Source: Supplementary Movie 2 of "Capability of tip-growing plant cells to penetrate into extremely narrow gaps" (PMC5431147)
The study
The authors build PDMS microfluidic devices with artificial gaps as narrow as 1 µm and test how tip-growing plant cells (pollen tubes, root hairs, moss protonemata) behave when they meet them.

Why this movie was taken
It follows the nuclei inside a Torenia fournieri pollen tube in a device with a 1 µm wide, 4 µm high gap; a tube is normally about 8 µm across. Tubes grow out of a cut, pollinated style into channels filled with growth medium. A pollen tube contains one vegetative nucleus and two sperm cells. The transgenic line RPS5Ap::H2B-tdTomato labels the vegetative nucleus and the sperm cell nuclei (shown in magenta); the marker does not label the tube wall or the channel walls. Single panel, spinning-disk confocal, 10x objective, one image every 20 s according to the methods. The printed clock (min:s) runs from 00:00 to 12:40. The arrow marks the position of the microgap. Scale bar 20 µm.

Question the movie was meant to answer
What happens to the position and shape of the labelled nuclei of the pollen tube at a 1 µm gap?

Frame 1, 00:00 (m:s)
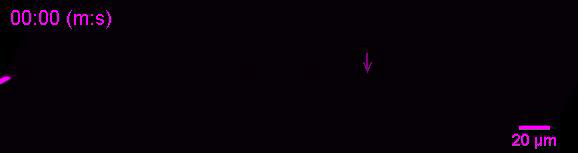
A pollen tube is a single cell that elongates only at its tip, where secretory vesicles supply membrane and wall material while turgor pushes the soft apex forward. Its cargo is one vegetative nucleus and two sperm cells, which in flowering plants usually travel as a linked group, the male germ unit, some distance behind the tip. Work in other pollen tubes attributes this transport to the actin and microtubule cytoskeletons and their motors, with the tube's older part left behind as vacuole and callose plugs. The H2B-tdTomato histone fusion marks the chromatin of these nuclei, so the advancing tip itself is invisible here. The device asks whether nuclei can follow a tube through a 1 µm gap, about an eighth of its normal width, and how far their chromatin must deform to do so.

At the start, the first labelled nucleus is just entering the field, roughly 230 µm short of the gap. It is already slender and lies along what is presumably the tube axis, so some elongation precedes any squeeze by the gap. It is probably the vegetative nucleus, which often leads, but one partly visible nucleus cannot settle that. No labelled nucleus is at or beyond the gap, and the tip's position relative to it is unknown.

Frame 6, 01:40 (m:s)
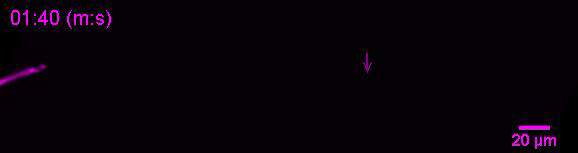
The leading nucleus is being carried up the tube toward the gap, and it is far more drawn out than its first visible stub suggested. By 01:40 its chromatin forms a continuous thread at least 30 µm long, its rear still out of view, with a small bead at the front just ahead of a brighter stretch. The gap is still about 210 µm away, so this elongation cannot come from the gap. More likely, cytoskeletal pulling and cytoplasmic flow draw out a deformable nucleus inside the narrow tube. The length favours the vegetative nucleus, though closely aligned nuclei could also contribute.

Progress is not visibly steady: the signal nearly vanishes around 00:40–01:00, then the front advances about 20 µm in the last 40 s. Histone label would not disappear and return so fast, so the nucleus probably left the focal plane or briefly slipped backward; the frames cannot separate these, and the apparent late speed is therefore uncertain.

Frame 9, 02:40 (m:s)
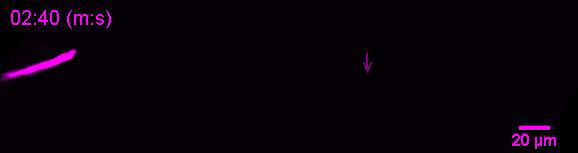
The nucleus keeps travelling toward the gap, and nearly its whole length has now come into view: a single rod of chromatin about 50 µm long, tapering to a dim rear. It is several times longer than the tube is wide and still about 190 µm short of the gap, so this stretched form belongs to ordinary transport. That strengthens the case for the vegetative nucleus, whose chromatin is known to be looser than that of sperm. No separate sperm nuclei can be made out.

The front advances about 20 µm in this minute, roughly half of it in the last 20 s, which suggests uneven pulling rather than a fixed offset from a steadily growing tip. A small knob recurs at the leading end, perhaps where cytoskeletal force draws the envelope forward. The H2B signal brightens and broadens too quickly for new histone, so the nucleus has probably moved into focus; this favours the focal explanation for the earlier fading, and saturation exaggerates the thickening.

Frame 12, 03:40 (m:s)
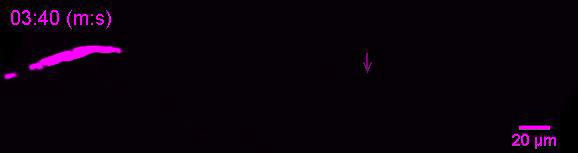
The leading nucleus is being pulled forward from its front and stretched as it goes. The front gains only about 1 µm, then 6 µm, then roughly 22 µm in the last 20 s, while the rear follows by about 9 µm, so the chromatin lengthens from about 45 to 60 µm. That surge is faster than pollen tubes usually elongate, so the nucleus is probably moving within the cytoplasm, drawn by motors or streaming. The front was dim at 03:20, however, so a hidden leading strand coming into focus may exaggerate the jump. The nucleus also bends smoothly, probably following the tube's curve; with 160 µm left, the gap is not shaping it.

A second labelled body, at least 8 µm long, now trails by a similar distance. It is probably a sperm nucleus of the male germ unit, though a thin tail of the vegetative nucleus remains possible. The "dim rear" noted at 02:40 may have included this body.

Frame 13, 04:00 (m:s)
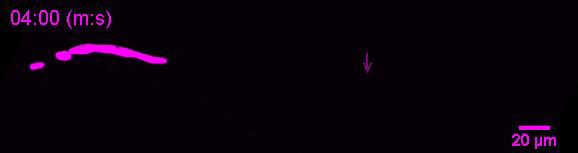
The whole nuclear train surges forward together, and it now looks like a complete male germ unit. The vegetative nucleus advances about 30 µm at its front in 20 s, while a compact body at its rear and the separate trailing body each move about 17 µm, keeping their spacing of roughly 16 µm. The two bodies are similar in size (9–10 µm long), so they are probably the two sperm nuclei, with the first close behind the vegetative nucleus. The earlier 60 µm length therefore probably included this sperm nucleus; the vegetative chromatin itself is now about 60 µm long and still stretching.

This second rapid advance, with both trailing bodies moving too, makes a focus artefact less likely and points to transport within the cytoplasm, well above usual tip growth rates. The matched sperm movement fits a physical linkage, though shared streaming could do the same. The compact sperm nuclei barely change shape while the vegetative nucleus stretches and bends, presumably along the tube. The gap is still about 130 µm ahead.

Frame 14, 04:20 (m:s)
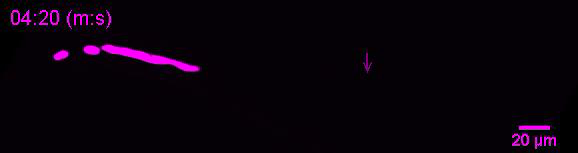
The male germ unit keeps travelling fast toward the gap, but the vegetative nucleus is now transported more than stretched. Its front and rear both advance about 21 µm in 20 s, so its length stays near 65 µm; the stretching noted at 04:00 has paused. That is still about 1 µm/s, which favours movement through the cytoplasm over simply keeping pace with tip growth.

The sperm nuclei follow with a graded lag: the first moves about 18 µm and the second about 15 µm. A small dark space now separates the first from the vegetative nucleus, supporting its identity as a distinct nucleus, and the sperm spacing widens to about 20 µm. This could reflect a slightly extensible linkage, since H2B does not show the connecting membranes, or uneven streaming.

The vegetative nucleus straightens as its rear leaves the earlier bend, where the sperm nuclei now follow, so the tube's path probably set that curve. About 108 µm remains to the gap.

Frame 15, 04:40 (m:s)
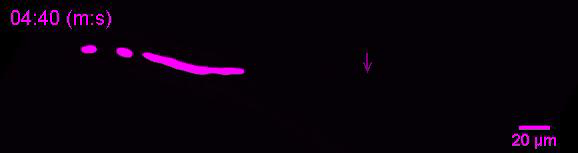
The male germ unit is speeding up, and the vegetative nucleus is pulling away from the sperm. Its front advances about 29 µm and its rear about 26 µm in 20 s, roughly 1.4 µm/s, so it is mostly transported, with only slight lengthening to nearly 70 µm. The first sperm nucleus moves about 21 µm and the second about 18 µm. The space behind the vegetative nucleus therefore opens from about 1 to 6 µm, while the sperm spacing grows to about 23 µm.

This graded lag argues against a rigid coupling or uniform bulk flow. Force probably acts mainly on the vegetative nucleus, with an unlabelled, extensible link paying out behind it, though independent transport of each body would look similar.

Each body passes through positions held earlier by the one ahead and tilts to match the local path, further evidence that the tube's course sets these bends. The gap remains about 80 µm ahead.

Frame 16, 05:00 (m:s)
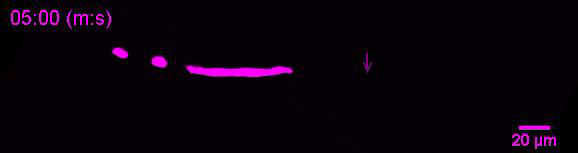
The male germ unit keeps up its fast run, with the vegetative nucleus still outpacing the sperm. Its front advances about 31 µm and its rear 28 µm in 20 s, about 1.5 µm/s, so it is carried almost as a unit at nearly 70 µm long. The first sperm nucleus moves about 22 µm and the second 20 µm; the space behind the vegetative nucleus doubles to about 12 µm, while the sperm spacing widens only slightly, to about 25 µm. The sperm pair therefore stays better matched than its link to the vegetative nucleus, as expected if force acts mainly on the latter, though separate transport still fits.

The vegetative front has covered over 130 µm since 03:20, so much of that tube was probably already built ahead of it. The nucleus straightens behind but bends slightly at its narrowed front, perhaps at a new turn in the tube. With about 47 µm left, the gap has not visibly slowed it.

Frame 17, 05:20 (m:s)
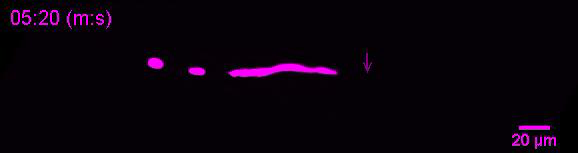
The male germ unit continues its run at about 1.4 µm/s, and the vegetative nucleus now bends as it threads along the tube. Its front and rear advance about 29 and 27 µm, so it remains about 70 µm long. The arch in its middle lies close to where its front was bending at 05:00, while the nucleus has slid through by almost 30 µm. This supports a turn in the tube, or an obstacle within it, rather than a fixed kink in the chromatin.

The sperm nuclei advance about 24 and 23 µm, slightly faster than before, so they fall behind more slowly. The space behind the vegetative nucleus grows only from about 12 to 15 µm, and sperm spacing to about 27 µm. An unlabelled link becoming taut could explain this, but so could similar transport of each body.

The vegetative front tapers about 19 µm short of the gap. It resembles the narrowed front seen earlier, so it need not be a response to the gap.

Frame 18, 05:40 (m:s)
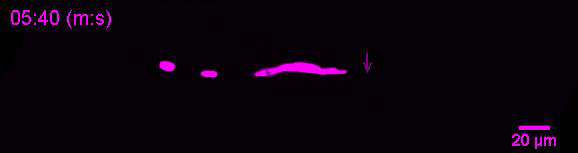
The male germ unit brakes sharply, and the vegetative nucleus shortens as its rear catches up with its front. The front advances only about 6 µm in 20 s, against 29 µm before, while the rear still moves about 17 µm. The chromatin shortens from about 70 to 58 µm and thickens in the middle, as expected if a stretched nucleus recoils or bunches up once its front slows. Its rear is dim and tapering, so some tail may be out of focus and the shortening overestimated.

The sperm nuclei slow too, to about 7–8 µm, keeping their 27 µm spacing. Slowing this far back could mean that transport dropped along the tube, not just that the front met an obstacle. The vegetative nucleus's rear leaves the first sperm nucleus behind, widening the space from about 15 to 24 µm, which weakens the taut-link idea at 05:20.

The front is still about 13 µm short of the gap. In the companion bright-field movie of a 1 µm gap, however, the channel funnels over the last 30 µm or so and is already down to about 9 µm, no wider than that tube, at this distance. If this device has the same shape, the front is probably reaching tube that is beginning to narrow. Its chromatin is thinner than that, so nothing shows that it has been squeezed yet.

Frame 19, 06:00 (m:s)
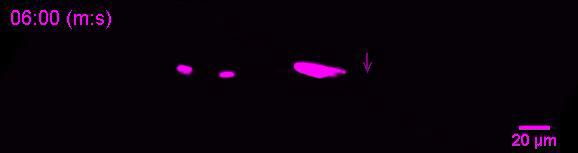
The vegetative nucleus has stalled at its front and collapsed forward into a compact spindle. Its tapered front stays about 13 µm short of the gap while its rear moves up about 25 µm, nearly as fast as during the run. The chromatin shortens from about 58 to 33 µm and widens to roughly 8 µm, close to a normal tube's width, although saturation exaggerates this. Shortening with thickening fits the same nuclear volume being redistributed, either by recoil as pulling on the front eased or by continued push from behind against a halted front. Recoil has some support from Arabidopsis, where pollen vegetative nuclei lacking outer-envelope linkers are shorter and rounder, perhaps because less force acts on them (PMC7529407). The blunt, bright rear makes an out-of-focus tail unlikely.

The sperm nuclei still advance together, about 11 µm each and slightly faster than before, with spacing unchanged at 27 µm. That weakens my 05:40 suggestion of a tube-wide drop in transport: the block is probably local to the nuclear front. The front has stopped where the channel in the companion movie is about as narrow as a tube, so a nucleus this thick could be lodging in the mouth of the funnel; the walls are not visible here. The space behind the vegetative nucleus widens to about 38 µm, so any link to the sperm must be very extensible.

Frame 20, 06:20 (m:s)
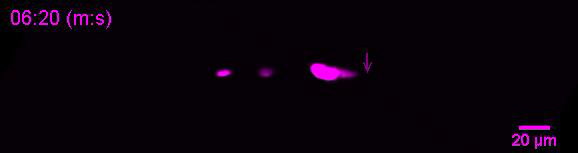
The vegetative nucleus now holds its chromatin unevenly, with a bulky rear and a thin leading strand reaching toward the gap. Its front creeps about 7 µm, to roughly 6 µm short of the gap, while its rear closes by about 11 µm, so it shortens slightly to about 30 µm. Most of the signal sits in a swollen rear about 20 µm long, and the front is narrow and dim. Over this stretch the channel in the companion bright-field movie narrows from about 9 to 5 µm, so converging tube walls could be moulding the front while the wide rear is held back. Active pulling on the front of the envelope would look similar, and some defocus could contribute to its dimness.

Both sperm nuclei resume fast travel, about 25 µm each in 20 s with spacing still 27 µm, cutting the space behind the vegetative nucleus from about 38 to 24 µm. Transport along the tube therefore persists, and the resistance is local to the vegetative nucleus. Since the sperm now outrun it, simple towing by its forward motion cannot explain their speed; their own transport, streaming or recoil of a stretched link could.

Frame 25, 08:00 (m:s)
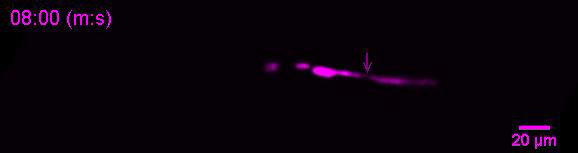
The vegetative nucleus is threading its chromatin through the gap while its rear stays put. The bulk first fills the narrow leading strand up to about 4 µm short of the gap. By 07:00 a faint filament has crossed, reaching about 11 µm beyond it. It creeps to 20 µm by 07:40, then jumps to about 45 µm by 08:00. The rear remains about 35 µm short, so the nucleus stretches from 30 to 80 µm and its swollen part shrinks. Chromatin is therefore being redistributed through the constriction, with the signal thinnest at the gap. Pulling or streaming on the far side probably drives it. Tube already extends at least 45 µm past the gap; in the companion movie a tip grows at only about 0.25 µm/s, so this tip had probably crossed before the nucleus stalled.

The sperm nuclei crowd up behind the held vegetative nucleus. By 06:40 only one separate body is visible; it is probably the second, having run about 35 µm in 20 s, with the first hidden against the vegetative rear until it re-emerges at 07:20. Their spacing has fallen from 27 to about 15 µm, so any link between them is not rigid. Both then slip back, the second by about 14 µm after 07:00, and the spacing reopens to about 20 µm. Pull on the vegetative front is thus not reaching them; backflow or reversed transport is possible, and sperm in Arabidopsis tubes normally alternate forward and backward runs (PMC7921805). Neither has entered the gap.

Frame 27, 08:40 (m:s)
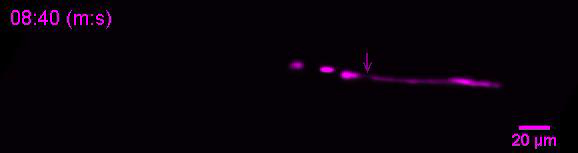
The vegetative nucleus is now being drawn through the gap as a dumbbell. A chromatin mass has gathered beyond the gap, just behind the front, and a thin thread joins it to the shrinking bulk still upstream. The front runs on at about 1 µm/s, from 45 to 88 µm past the gap. The rear has come unstuck, moving about 8 µm and then 10 µm, to some 17 µm short. Because the front still outpaces it, the nucleus stretches from 80 to about 105 µm, its longest yet. Force from the far side probably feeds chromatin through until the smaller rear can slide, though push from behind could help. The signal almost vanishes at the gap, but the rear's advance toward it suggests the nucleus is still continuous rather than torn.

The compact sperm nuclei go forward again, nearly in step with that rear, about 20 µm apart and the first only 2–4 µm behind it. This qualifies my 08:00 view that pull was not reaching them: a link may now transmit it, though shared streaming fits too. Neither sperm nucleus has reached the gap.

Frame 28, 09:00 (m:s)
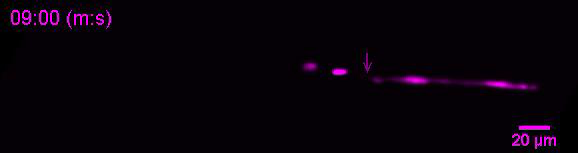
The vegetative nucleus has now cleared the gap. Its upstream bulk is gone, a second chromatin mass lies about 31 µm beyond the constriction, and a faint tail with a small bead ends about 3 µm past it. If this is the former rear bulk, it moved some 40 µm in 20 s, about twice as fast as the front, which advances roughly 22 µm to 109 µm past the gap. The two masses draw closer, from about 72 to 52 µm apart, as expected if a stretched nucleus recoils once its lagging part slips free; flow through the gap could also help. The passage fell between frames, however. Overall length stays near 105 µm, because the thin tail lags.

The continuous, dim chromatin between the masses supports the nucleus having stayed intact.

Both sperm nuclei advance only about 8–9 µm, the first ending about 12 µm short of the gap. The space behind the vegetative nucleus reopens from about 4 to 15 µm, so the rear's fast release was not passed on fully to them; any link must stretch across the gap.

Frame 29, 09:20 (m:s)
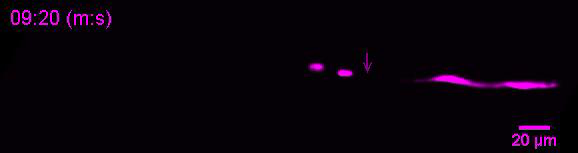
The vegetative nucleus, now free of the gap, is recoiling as it travels on. Its front slows to about 13 µm in 20 s, while its leading and rear chromatin masses advance about 15 and 25 µm and the visible end of its thin tail about 25 µm. The masses therefore close from roughly 55 to 45 µm apart, and total length falls by about 10 µm, to about 95 µm. This supports elastic recovery after release, although slower pulling at the front or faster streaming behind could also contribute. The whole nucleus brightens by about half within these 20 s, too fast for new histone, so it has moved into better focus. The brighter chromatin bridge therefore cannot show chromatin flowing back between the masses, but it does support an intact nucleus. The rear mass now arches, so the tube beyond the gap probably offers more room than the constriction; in the companion movie the tube swells as soon as it leaves the gap.

The compact sperm nuclei creep only about 3–4 µm, still about 19 µm apart, with the first about 9 µm short of the gap. The space behind the vegetative nucleus more than doubles to about 38 µm, so its forward motion is scarcely transmitted to them; an unlabelled link may be stretching, slack or broken.

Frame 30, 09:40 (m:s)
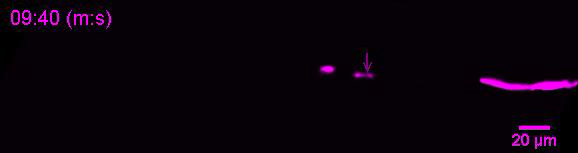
The first sperm nucleus is now threading the gap and deforming as it does so. Its front advances about 14 µm in 20 s to roughly 4 µm past the constriction, while its rear moves about 10 µm. The compact body stretches from about 10 to 13 µm, becoming a thin dumbbell with most chromatin still upstream. Sperm chromatin, which kept its shape during the run, can therefore also yield, though far less than the vegetative nucleus did. The second sperm nucleus follows by 7–8 µm and remains compact, so this deformation is local to the gap.

The vegetative nucleus continues to recoil: its faint tail has been drawn in, and the dim bridge has filled, leaving nearly continuous bright chromatin. Its rear is about 73 µm past the gap, but its front has reached the edge of the field, so its full length (at least 63 µm) is unknown.

The space between them widens to nearly 70 µm, making direct towing less likely; streaming or the sperm cells' own transport could drive entry, though a very long link remains possible.

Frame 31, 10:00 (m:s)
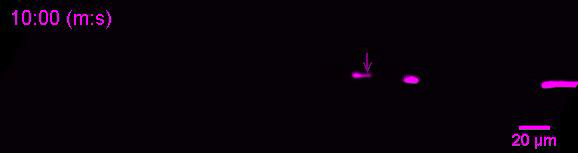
The first sperm nucleus has cleared the gap and regained its compact form, while the second takes its place and deforms in the same way. The first jumps about 31 µm in 20 s, ending 24–34 µm past the gap and shortening from about 13 to 10 µm, so its stretching was reversible. The order is inferred, but overtaking in so narrow a gap is implausible. The second stretches to about 12–13 µm, with its bulk upstream and a thin front 3 µm beyond. This repetition at one place confirms that the gap imposes the shape. A smaller, compact nucleus probably needs little rearrangement to pass, unlike the vegetative nucleus, which took about two minutes.

Fast transport has resumed on both sides: the second sperm nucleus advances 20–24 µm and the vegetative rear nearly 40 µm. Sperm spacing widens from about 24 to 32 µm, probably because release frees the first while the gap restrains the second. The vegetative nucleus is still drawing away, to about 79 µm ahead; with its front out of view, recoil and travel cannot be separated.

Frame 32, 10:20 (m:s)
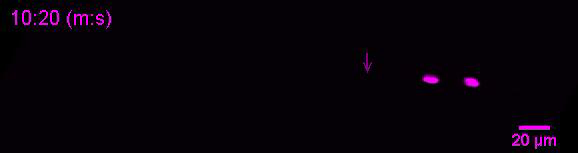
All three nuclei are now through the gap, and the second sperm nucleus has recovered from its squeeze as the first did. Its rear, upstream at 10:00, now lies about 36 µm past the constriction, and the body has shortened from 12–13 to about 10 µm. This second recovery strengthens the case that sperm deformation is brief and reversible, although the passage itself fell between frames.

The sperm nuclei make their fastest run yet: the second moves about 45 µm and the first about 39 µm in 20 s, roughly 2 µm/s. That is too fast for ordinary tip growth and points to motor-driven transport or streaming. Their spacing closes from about 32 to 27 µm, the value held upstream before the gap. An extensible link between them could restore it, but the second catching up once freed would look the same.

The vegetative nucleus has left the field, its rear advancing at least 24 µm, so its lead over the sperm is at least 64 µm and its further recovery cannot be followed.

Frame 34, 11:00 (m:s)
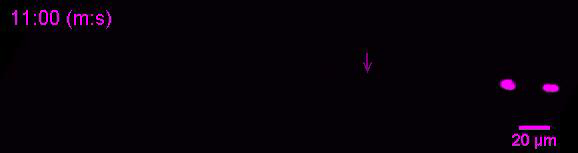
The sperm cells now travel as a matched pair down the tube beyond the gap, and their transport is slowing. Both nuclei advance about 33–34 µm in the first 20 s but only about 17 µm in the next, so their speed halves from about 1.7 to 0.85 µm/s. Simultaneous braking in open tube suggests weaker streaming or motor drive shared by both, or drag through a link, rather than an obstacle meeting one of them.

Their spacing holds at 27–28 µm. Had the second merely been catching up after release, it could have kept closing; settling at the pre-gap distance favours a physical connection, although uniform flow would also preserve it.

Both nuclei remain about 10 µm long, so the gap left no lasting elongation at this resolution. The second looks somewhat broader, perhaps from rotation or focus. No labelled fragment remains at the gap, consistent with intact passage. The vegetative nucleus is still out of view, so whether the sperm are regaining on it is unknown.

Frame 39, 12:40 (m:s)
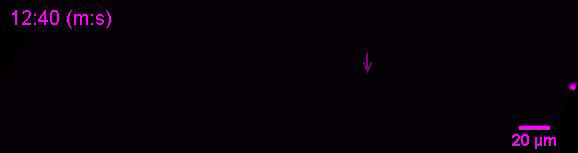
The sperm pair stops, slips back slightly, and then resumes travel well clear of the gap. From 11:00 to 11:20 neither nucleus advances, completing the slowdown, and by 11:40 both have retreated about 2 µm. They then restart together with steps of about 12 µm by 12:00 and, for the second, about 15 and 20 µm after that, reaching roughly 1 µm/s. Because they pause some 90–120 µm beyond the constriction, this is probably the tube's own intermittent transport, from fluctuating motor drive or streaming, rather than lasting harm from the squeeze.

Their spacing stays at 27–28 µm through stop, slip and restart for as long as both are visible, so they share one drive, a physical connection, or both. Each stays compact, about 10 µm long, and the second's broader look fades, which favours rotation or focus.

The first has left the field by 12:20, and the second is leaving at 12:40. No labelled chromatin remains visible at or upstream of the gap: all three nuclei passed, the vegetative one by extreme stretching, the sperm nuclei by brief, reversible deformation.

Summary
A pollen tube must carry its vegetative nucleus and two sperm cells toward its growing tip, probably by cytoskeletal motors and streaming. Here the vegetative nucleus led, already drawn out to about 70 µm by 04:40 and travelling at about 1.4 µm/s, while two compact sperm nuclei followed with a growing lag. From 05:40 its front braked about 13 µm short of the gap, and by 06:00 it had collapsed to about 33 µm. In the companion bright-field movie the channel funnels down to about tube width at that distance, so narrowing tube walls may have stopped it. A thin strand then crossed by 07:00, chromatin accumulated beyond the gap, and the nucleus stretched to about 105 µm at 08:40. It cleared the gap by 09:00 and began recoiling. The sperm nuclei crowded up behind it, slipped back while it was threading through, then entered the gap one after the other: the first was in it at 09:40, the second at 10:00, and both were past by 10:20. They ran on as a pair, paused around 11:20–11:40, and resumed before leaving the field. Tip growth and the cytoskeleton were not labelled, so the driving force is inferred. The companion tube's tip grew at only about 0.25 µm/s, so these 1–2 µm/s runs are movement inside the tube.

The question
All three labelled nuclei pass the 1 µm gap, vegetative nucleus first. It holds its bulk upstream (06:00–06:20), threads a thin filament through (07:00–08:00), becomes a dumbbell up to about 105 µm long (08:40), and recoils after release (09:00–09:40). Each sperm nucleus stretches only from about 10 to 12–13 µm (09:40, 10:00) and becomes compact again by the next frame. The movie answers clearly for order, passage and overall shape in this one tube. It answers only partly for the squeeze itself: release falls between frames, saturation, focus and resolution prevent width or volume measurements, and the vegetative nucleus leaves before its final shape is known. Later viability is untested.

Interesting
First, the vegetative nucleus was about 70 µm long well before the gap, yet shortened by half when its front stalled. It may be held stretched by forward pulling and elastic when that eases. In Arabidopsis, vegetative nuclei lacking outer-envelope linkers are shorter and rounder, which fits (PMC7529407). I am fairly confident of the shape change, less of the cause. Inhibitors of actin or microtubules, or linker mutants in this device, could test it.

Second, sperm spacing was about 27 µm whenever the pair ran freely late in the approach and after the gap, but it fell to about 15–20 µm when they were held up behind the vegetative nucleus and reached about 32 µm as one was released before the other. The distance from the vegetative nucleus ranged far more, from about 1 to nearly 80 µm. The sperm may share a flexible tether that goes taut near 27 µm and be only loosely tied to the vegetative nucleus. Confidence is moderate: shared streaming could match, and Arabidopsis sperm can travel independently once the germ unit comes apart (PMC7921805). A sperm membrane marker, or laser-cutting the link, would help.

Third, the second sperm nucleus slipped back about 14 µm while the vegetative nucleus occupied the gap. A nucleus might plug the gap and redirect flow. This is speculative, since a pause and small slip also occurred beyond the gap, and Arabidopsis sperm normally move forward and back with pauses (PMC7921805). Tracking organelles alongside nuclei in gaps of several widths would test it.

